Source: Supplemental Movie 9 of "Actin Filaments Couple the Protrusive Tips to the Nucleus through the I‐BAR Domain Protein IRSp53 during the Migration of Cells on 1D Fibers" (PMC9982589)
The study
The authors study how human U251 glioblastoma cells spread, pull and migrate on single suspended polystyrene fibers coated with fibronectin, and test the part played by IRSp53, an I-BAR domain protein that links the plasma membrane to actin, using CRISPR/Cas9 knockout cells.

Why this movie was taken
It belongs to a set imaging actin by lattice light-sheet microscopy in knockout cells expressing either GFP or GFP-IRSp53, on 135 nm fibers, 500 nm fibers or flat glass. The label here reads 500 nm fiber, U251 IRSp53-KO + GFP, so this cell lacks IRSp53 and carries GFP only. The signal is Halo-tagged actin, sparsely labelled with Halo-TMR, shown as a heat map (dark blue/purple low, white high) in a single 3D box view; GFP is not identified as a displayed channel. A dashed black line in the first frame probably marks the fiber, but the available text does not say so. The printed clock runs from 0:00:00 to 0:03:19. Scale bar 3 µm.

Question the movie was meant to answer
How does the actin signal behave over time in a cell without IRSp53 on a 500 nm fiber, particularly near the cell's edge, and in what direction and how fast does it move, if at all?

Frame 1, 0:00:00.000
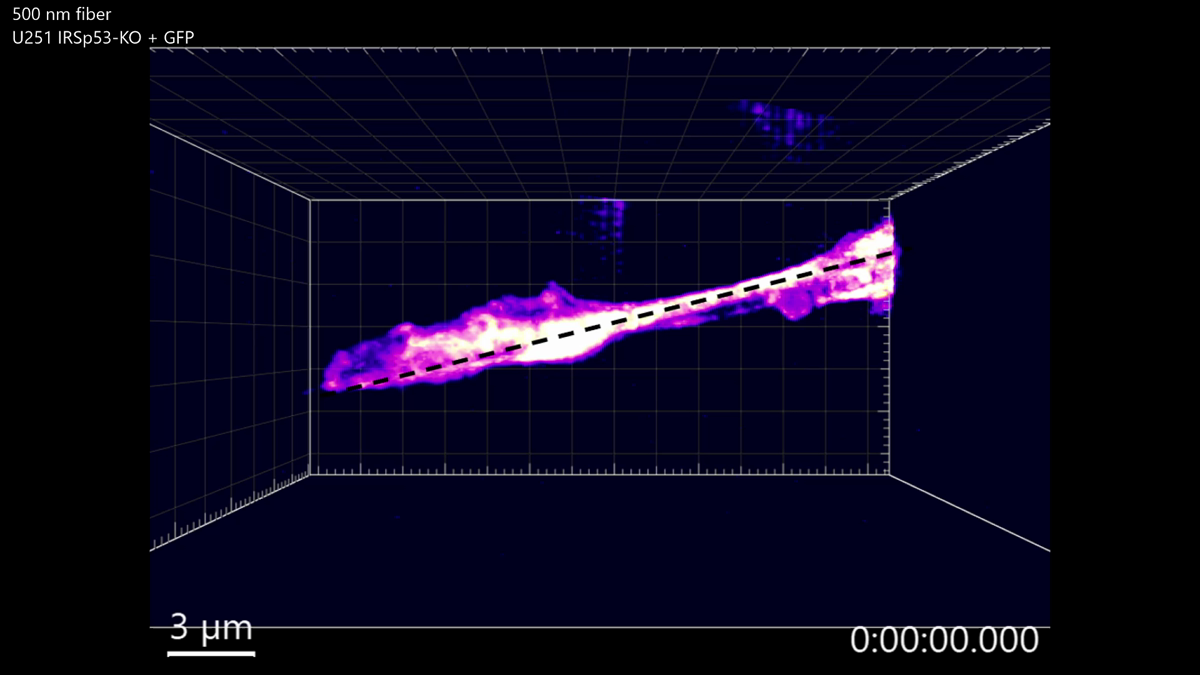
A glioblastoma cell has stretched a protrusion along a suspended fiber, gripping it through integrins bound to fibronectin. In cells generally, actin filaments assemble against the membrane at a protrusion's edge, while that polymerization and myosin II contraction drive the network rearward. Adhesions can engage this retrograde flow and turn it into traction on the fiber. IRSp53 normally binds curved membrane through its I-BAR domain and recruits actin regulators such as WAVE and Mena/VASP. This knockout therefore tests whether edge actin still assembles and flows when that link is missing. GFP alone should not replace it.

At the start, the protrusion ends in a free tip; its other end runs out of the imaged volume, probably toward the cell body. It spans roughly 20 µm by the printed bar, but it slants in depth, with the tip nearer the viewer, so its real length is probably 25-27 µm. Halo-actin is weak and patchy in the tip and along the thin, ruffled margin, where a small peak juts out, and densest in a swelling mid-protrusion and the narrow neck beyond it. A very faint separate spot lies about half a micrometre ahead of the tip, in line with the fiber; it may be the end of a thin process or label left on the fiber. The dense actin follows the dashed line, presumably the fiber, which suggests an axial bundle or cortex wrapped around it, though cell thickness also adds signal. The display saturates there, so flow will be easier to read in the thin margin. One frame cannot show direction or speed.

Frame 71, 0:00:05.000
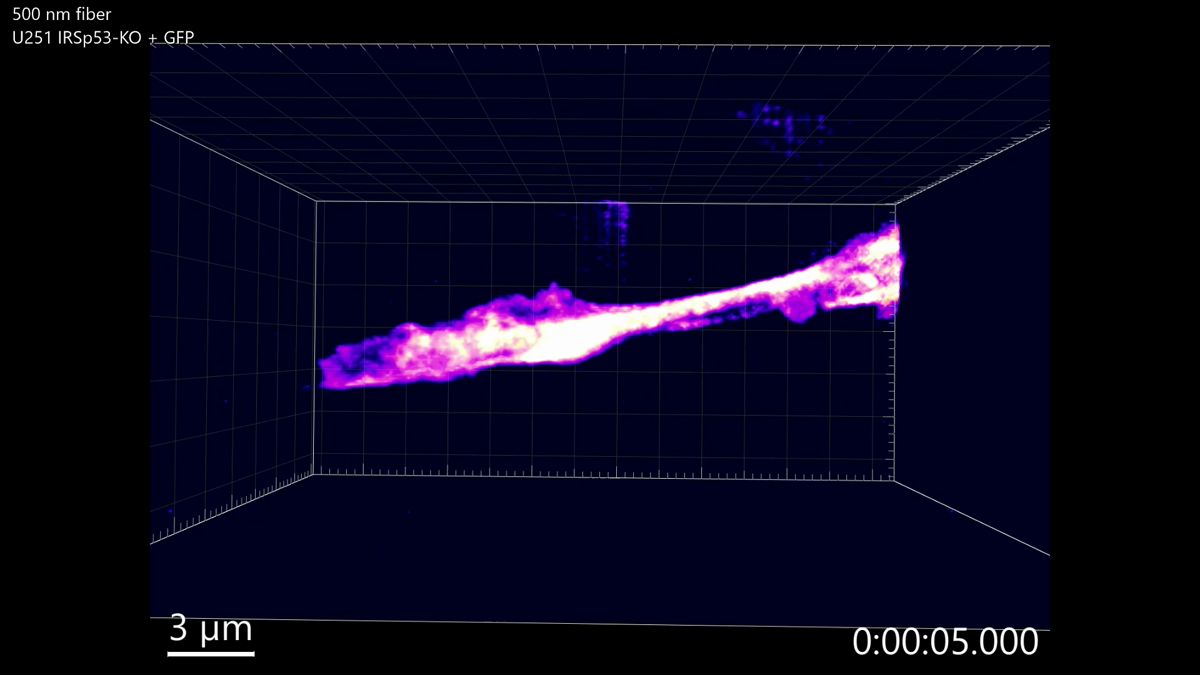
The protrusion keeps its overall actin architecture over these five seconds, with no directed flow that can be read yet. That is expected for so short a time: in other cells, flow runs at roughly 0.5-7 µm/min in the lamellipodium and 0.05-2.5 µm/min in the slower lamellum behind it [PMC2535565], so actin would move from a few nanometres to about half a micrometre. The box has also tilted slightly, so small shifts of the whole cell are not migration.

With the dashed line gone, the neck shows a continuous dense actin band running into the mid-protrusion swelling, which supports an axial bundle or cortex along the fiber. A fainter strand still runs beside it toward a small rounded bulge, possibly a bleb, and the marginal peak also persists. The free tip looks blunter and its weak, patchy actin is rearranged. Local polymerization and ruffling could do this without IRSp53, but the changed viewing angle may account for some of it.

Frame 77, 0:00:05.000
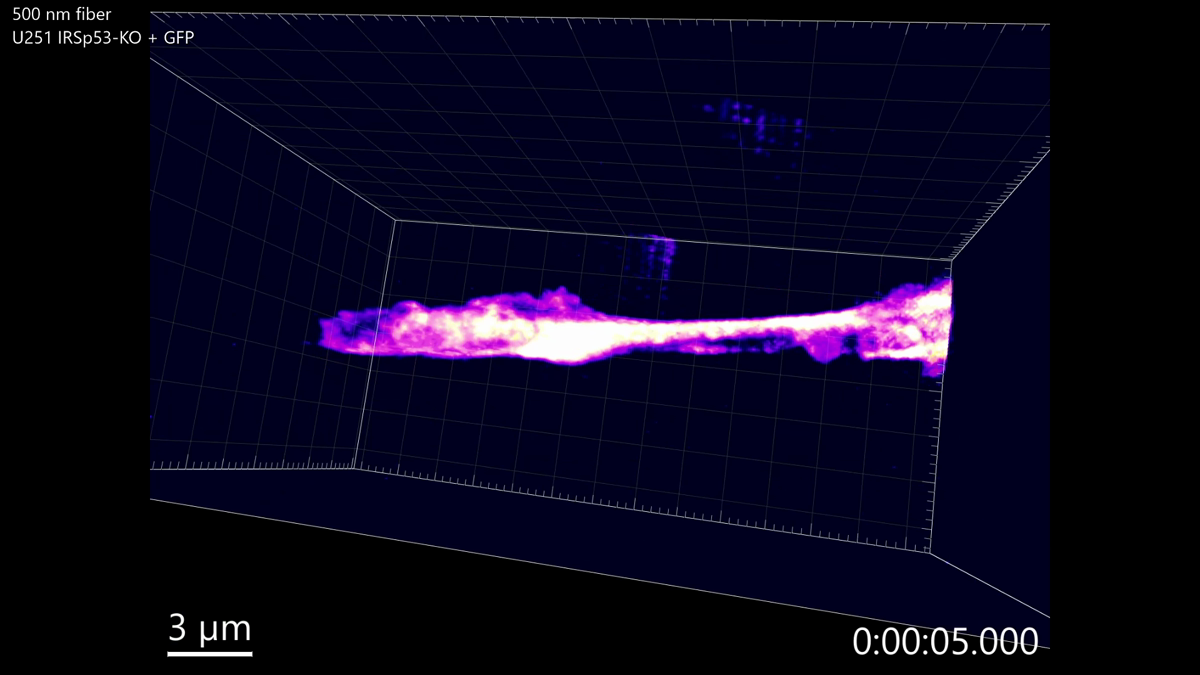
The cell did nothing measurable here: the clock stays at 5 s while the rendered volume turns, so the protrusion's levelling is a change of view, not a movement of actin, fiber or cell.

The new angle does help with the actin's three-dimensional layout. A dark gap now separates the fainter strand more clearly from the dense axial band along the neck, so the strand is probably a distinct structure, perhaps a thin secondary bundle or the actin-lined edge of a membrane sheet too thin to show. The bulge joins this side of the protrusion and stays weaker in Halo-actin than the band, which fits a bleb or small ruffle, though a single time point cannot separate them. The mid-protrusion swelling stays saturated and the free tip stays patchy from both angles, so that contrast is unlikely to come from one line of sight alone. Flow without IRSp53 remains untested until time advances.

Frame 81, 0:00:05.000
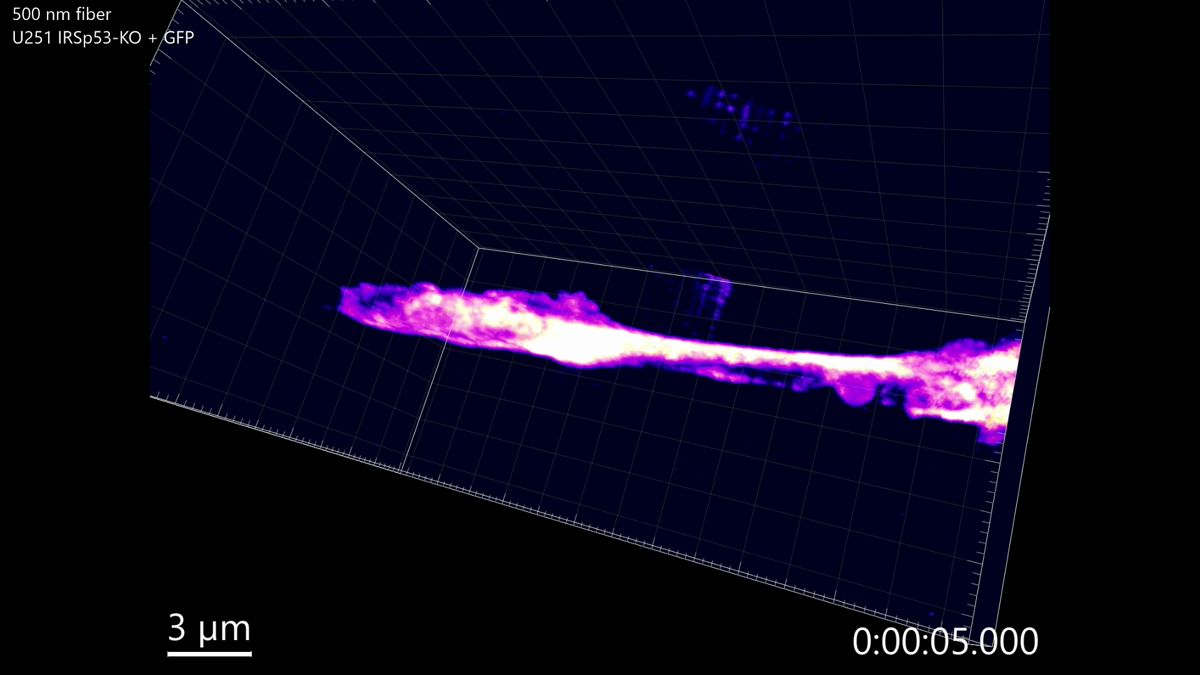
The cell again has no time to act: the clock holds at 5 s while the volume turns further, so the protrusion's new slope says nothing about flow or migration without IRSp53.

The angle does clarify the actin layout where the neck widens, probably toward the cell body. The dense axial band fans out there into a weaker, mottled Halo-actin network, bordered on the opposite side by a second dense edge that starts abruptly. The faint, broken strand beside the neck, the bulge and this edge lie roughly in a row, so they may belong to one margin, such as a thin membrane sheet with actin bundled along parts of its rim. The gaps between them leave separate structures possible. A second rounded, weakly labelled lobe now stands out on the other side of the wide region, so such bulges are not confined to one flank. Only later time points can show whether they are blebs, which typically grow and retract within about a minute or two.

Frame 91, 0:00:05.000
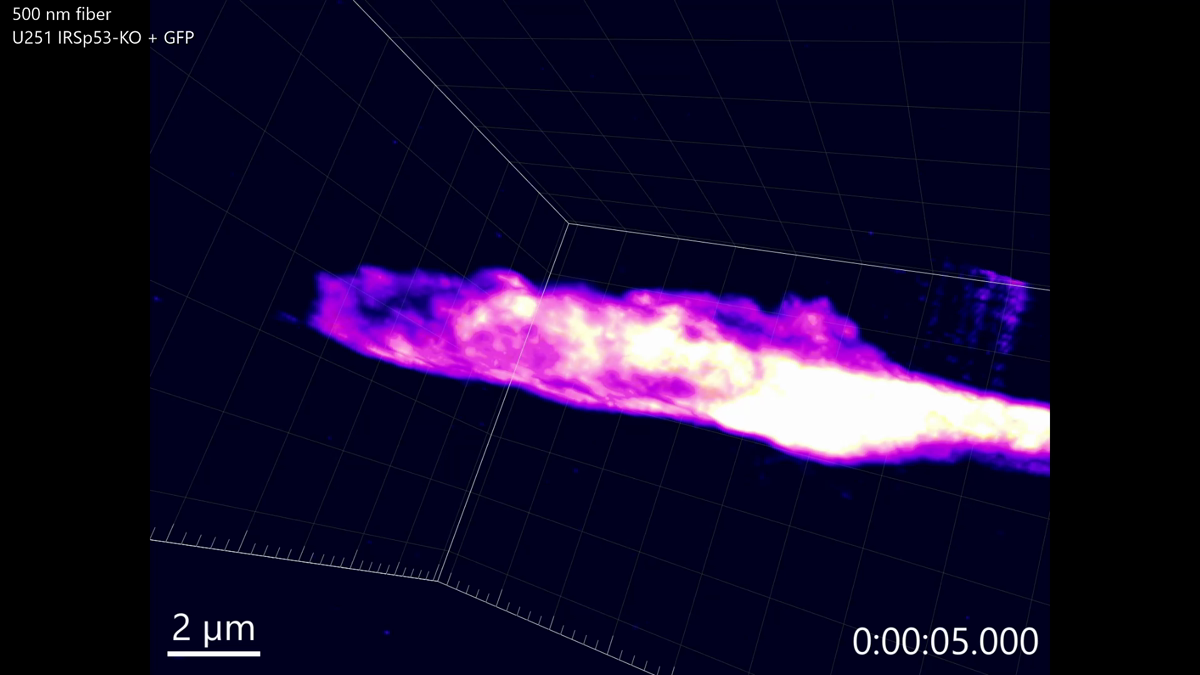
The cell is still held at 5 s, so the apparent enlargement is a closer view and not growth. That view centres on the front of the protrusion, where edge-actin flow would be sought.

Across roughly 7 µm, Halo-actin rises from a weak, patchy tip through a mottled network to the saturated swelling. Such a gradient could arise if filaments assemble near the tip and compact rearward, but a thicker cell there would look the same. The tip's dim pocket is edged by stronger signal, which suggests a thin sheet or cortical shell with actin concentrated at its margin. One flank is smooth, with fine streaks running along it, perhaps filaments aligned with the fiber. The other carries irregular folds and the peak, probably small ruffles. IRSp53 loss has therefore not abolished actin-rich edge structures, though whether they assemble or flow normally cannot be judged yet.

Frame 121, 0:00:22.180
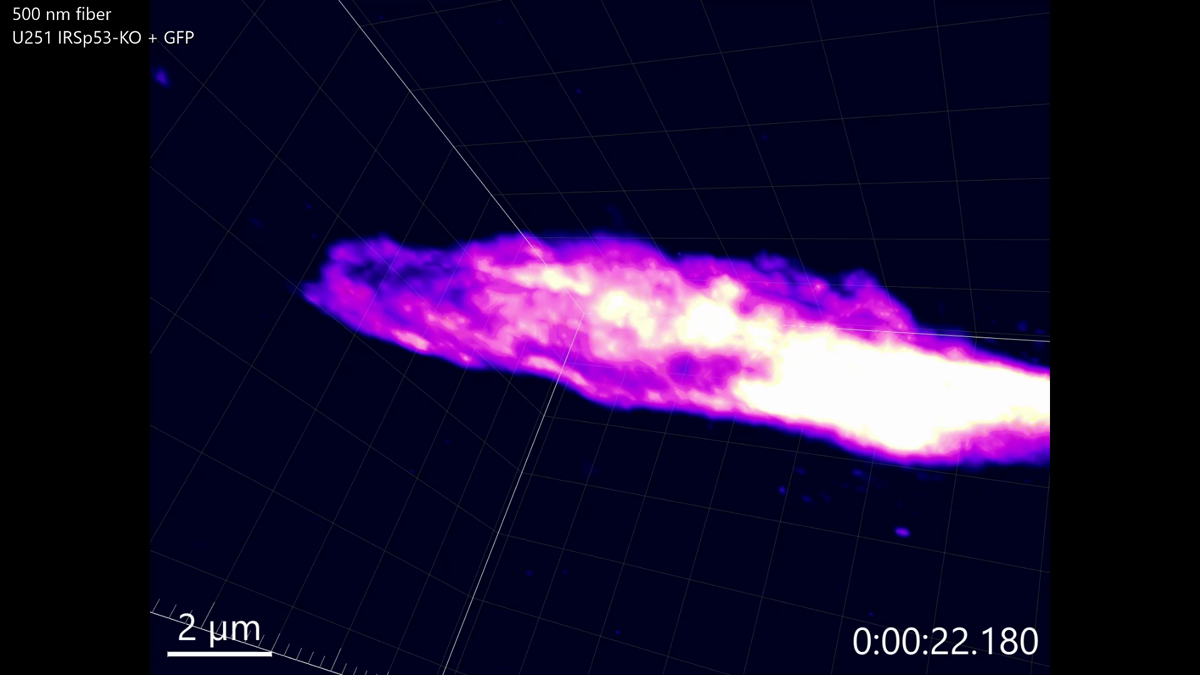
The protrusion now has time to act, and over these 17 s its actin remodels locally while its overall layout holds. The clearest change is along the ruffled flank: the peak loses its sharp outline and subsides into a lower fold, while the margin closer to the tip rounds outward. Small actin-rich ruffles folding and collapsing, through local assembly and disassembly without IRSp53, could do this, though the view is still turning and enlarging, so part of it may be perspective.

Coherent rearward flow is not evident. Scaled for the enlargement, the remnant of the peak, the dense patch in the mottled network and the dimmer pocket beside it stay within a few tenths of a micrometre of their earlier distances from the tip. Flow near 1 µm/min would carry actin only about 0.3 µm, so slow flow remains possible. Halo-actin on the smooth flank breaks into short oblique streaks near the tip, possibly bundles or folds that later positions could track. The tip itself neither clearly extends nor retracts.

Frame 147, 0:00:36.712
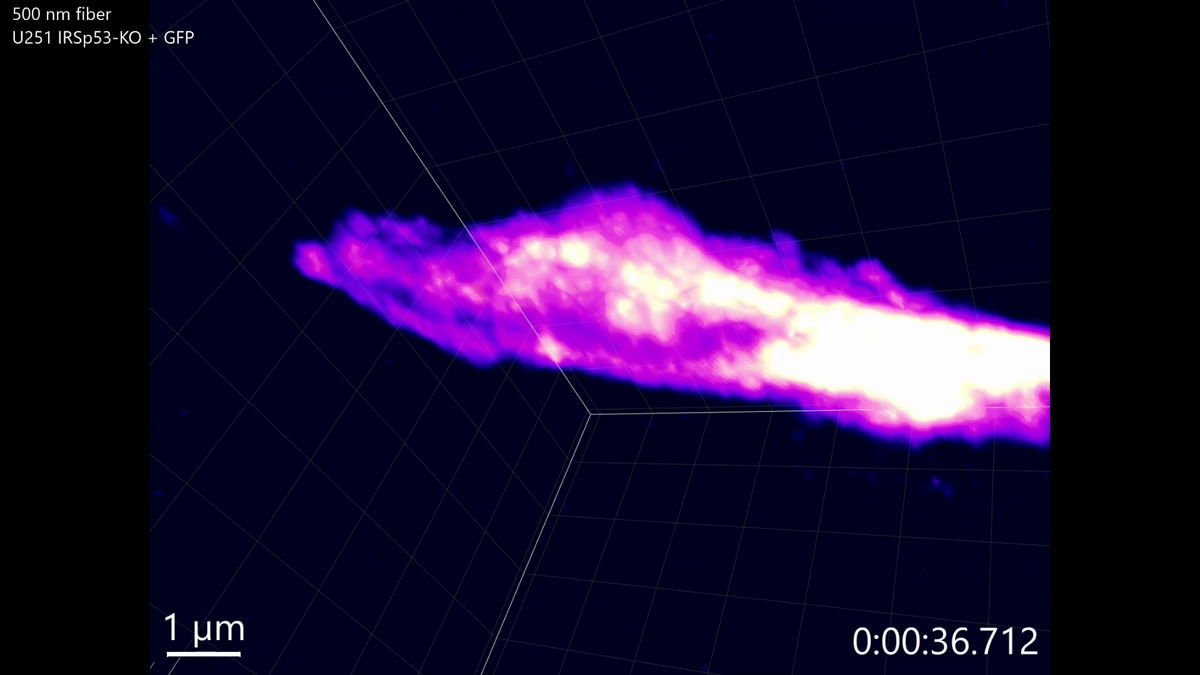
The knockout cell keeps an actin-rich, folded edge, so it can still build such structures without IRSp53. On the ruffled flank, the low rounding noted earlier becomes, over these 14 s, a broad, Halo-actin-containing hump standing very roughly 0.3-0.5 µm above its former outline. The view rolls around the fiber by about 15° meanwhile, which could swing a standing bulge toward profile, so its height does not by itself show growth. Closer to the swelling, the remnant of the peak shrinks to small knobs. Branched actin assembly driving a new ruffle while an older one folds down would explain this pairing, as could a bleb refilling with actin, but the rotation could produce much of it. At the free tip, the pointed corner becomes a small, more actin-rich knob, which may be local filling of the front rather than extension.

The bright streaks on the smooth flank mostly fade rather than moving as a traceable group, so filament turnover or tilting is as plausible as flow. The dimmer pocket stays just tipward of the swelling, and no coherent rearward stream is evident.

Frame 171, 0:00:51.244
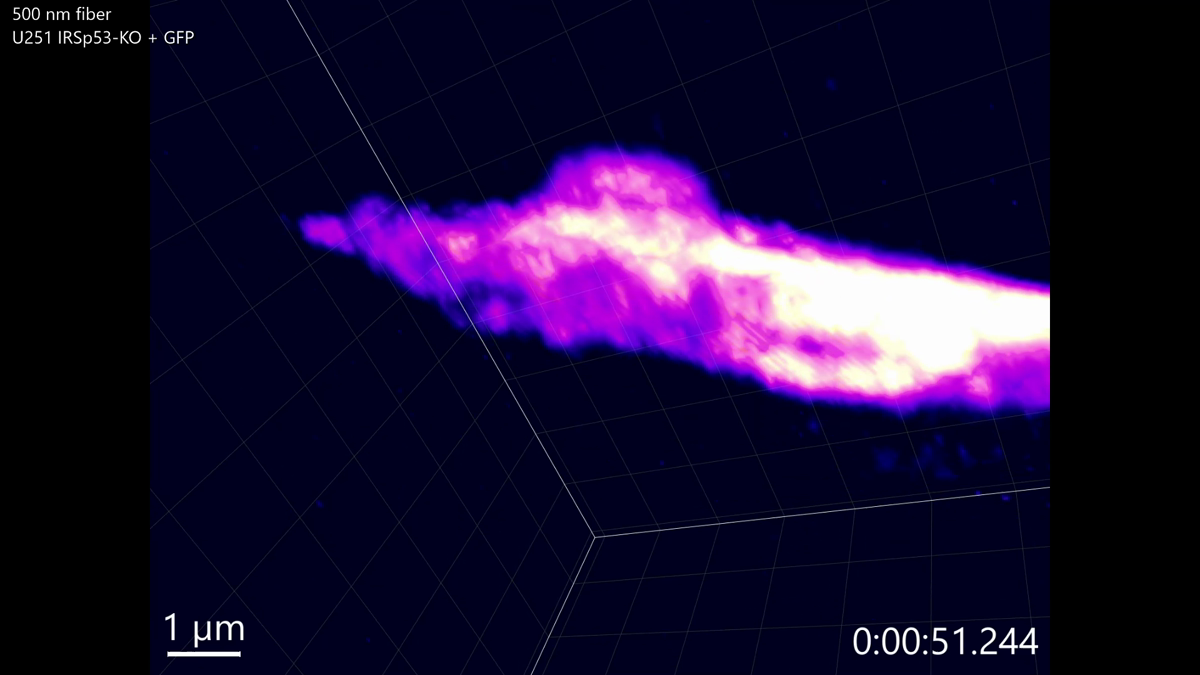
The knockout cell now shows a steep-sided, rounded dome about 2.5 µm wide where the hump stood, apparently some 0.2-0.3 µm taller. The view rolls around the fiber by roughly 20° in these 14 s, bringing more of the bulge into profile, so this rise cannot be taken as inflation. Brighter Halo-actin patches stand out inside it, while a dense actin band persists beneath. A pressure-driven bleb that has acquired actin would look like this, and so would a curved, actin-driven ruffle; because the order of membrane lifting and actin filling is not visible, neither is favoured. The dome shows no retraction.

The dome stays about 4.5-5 µm behind the tip instead of travelling rearward. One patch near the smooth flank drifts perhaps 0.2-0.3 µm toward the swelling before becoming untraceable. That would fit flow near 1 µm/min, but rotation could produce it too. The tip's knob narrows without clear net advance.

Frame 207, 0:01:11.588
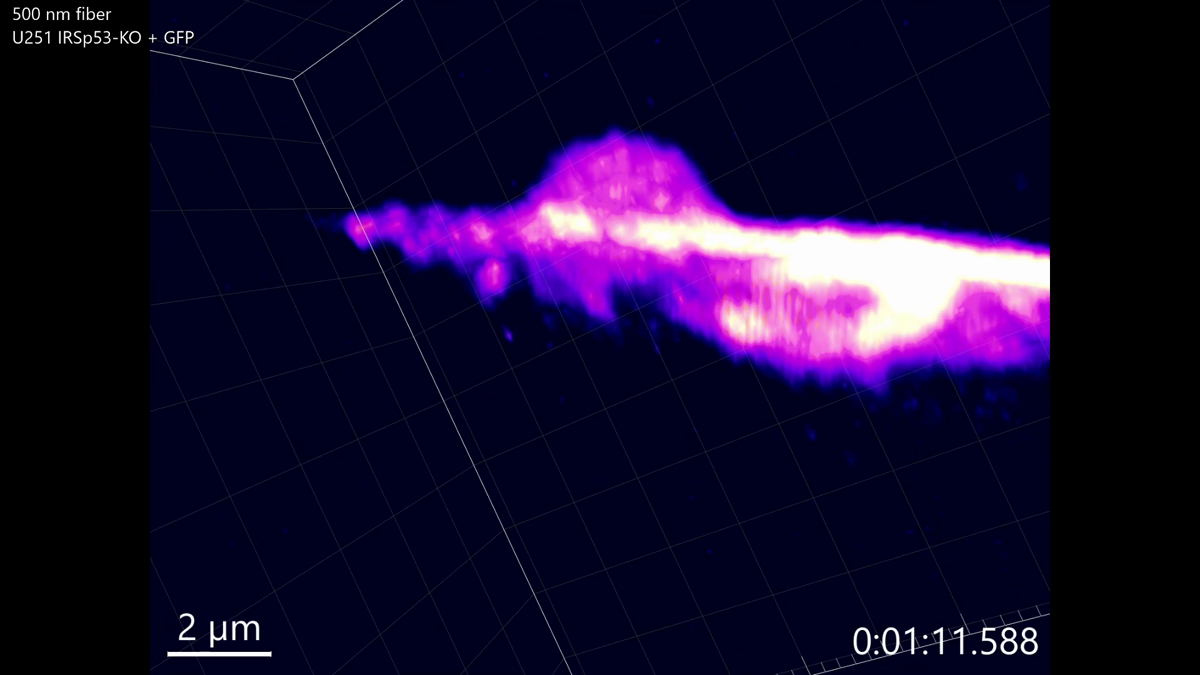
The knockout cell holds its dome up for another 20 s while the actin ahead of it thins. The dome looks as high or slightly higher, but the view has rolled a further 25° or so around the fiber and shows it nearly in profile, so no growth need be inferred. Its bright Halo-actin patches even out into a mottled fill without a bright rim. That weakens the bleb reading, since blebs elsewhere usually line themselves with cortex before retracting; a broad actin-filled ruffle fits at least as well. The dense band at its base persists, and the dome stays about 4.5 µm behind the bright tip.

Toward the tip, the smooth flank breaks into notches and a nearly detached knob. The bright end draws back roughly half a micrometre, mostly in the last 9 s. Local disassembly or retraction could do this, but faint signal remains ahead, and foreshortening or an edge-on sheet could contribute. No patch can be followed in a rearward stream. The fine parallel streaks on the swelling turn with the view, so they may be rendering rather than filaments.

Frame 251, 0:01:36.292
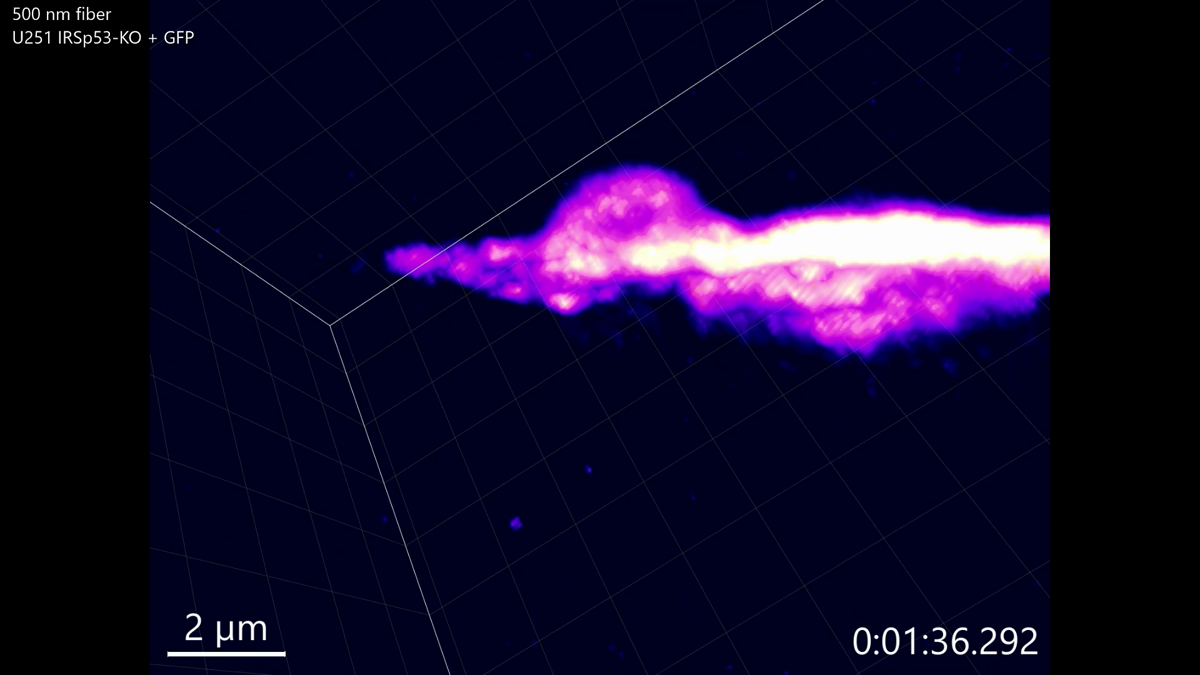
The knockout cell keeps its dome standing, now about 45 s after it first appeared as a steep outline. Its height and spacing from the tip stay nearly constant once the slow shrinking of the view is allowed for, so it neither retracts nor rides rearward. Late in the interval, Halo-actin patches form an arc around a dimmer center. Actin lining a bleb would look like this, but so would a curved ruffle, and a bleb still this tall would be slow by usual standards.

The nearly detached knob rejoins the smooth flank within 3 s and the tip withdraws no further, so the earlier thinning was partly flicker rather than sustained disassembly. Nearby, a ragged fringe thins as a compact actin-rich patch forms.

The swelling's dense lobe sinks into the axial band without shifting along the fiber; the band's opposite side bulges simultaneously, so rotation probably explains most of this. No patch shows sustained rearward flow.

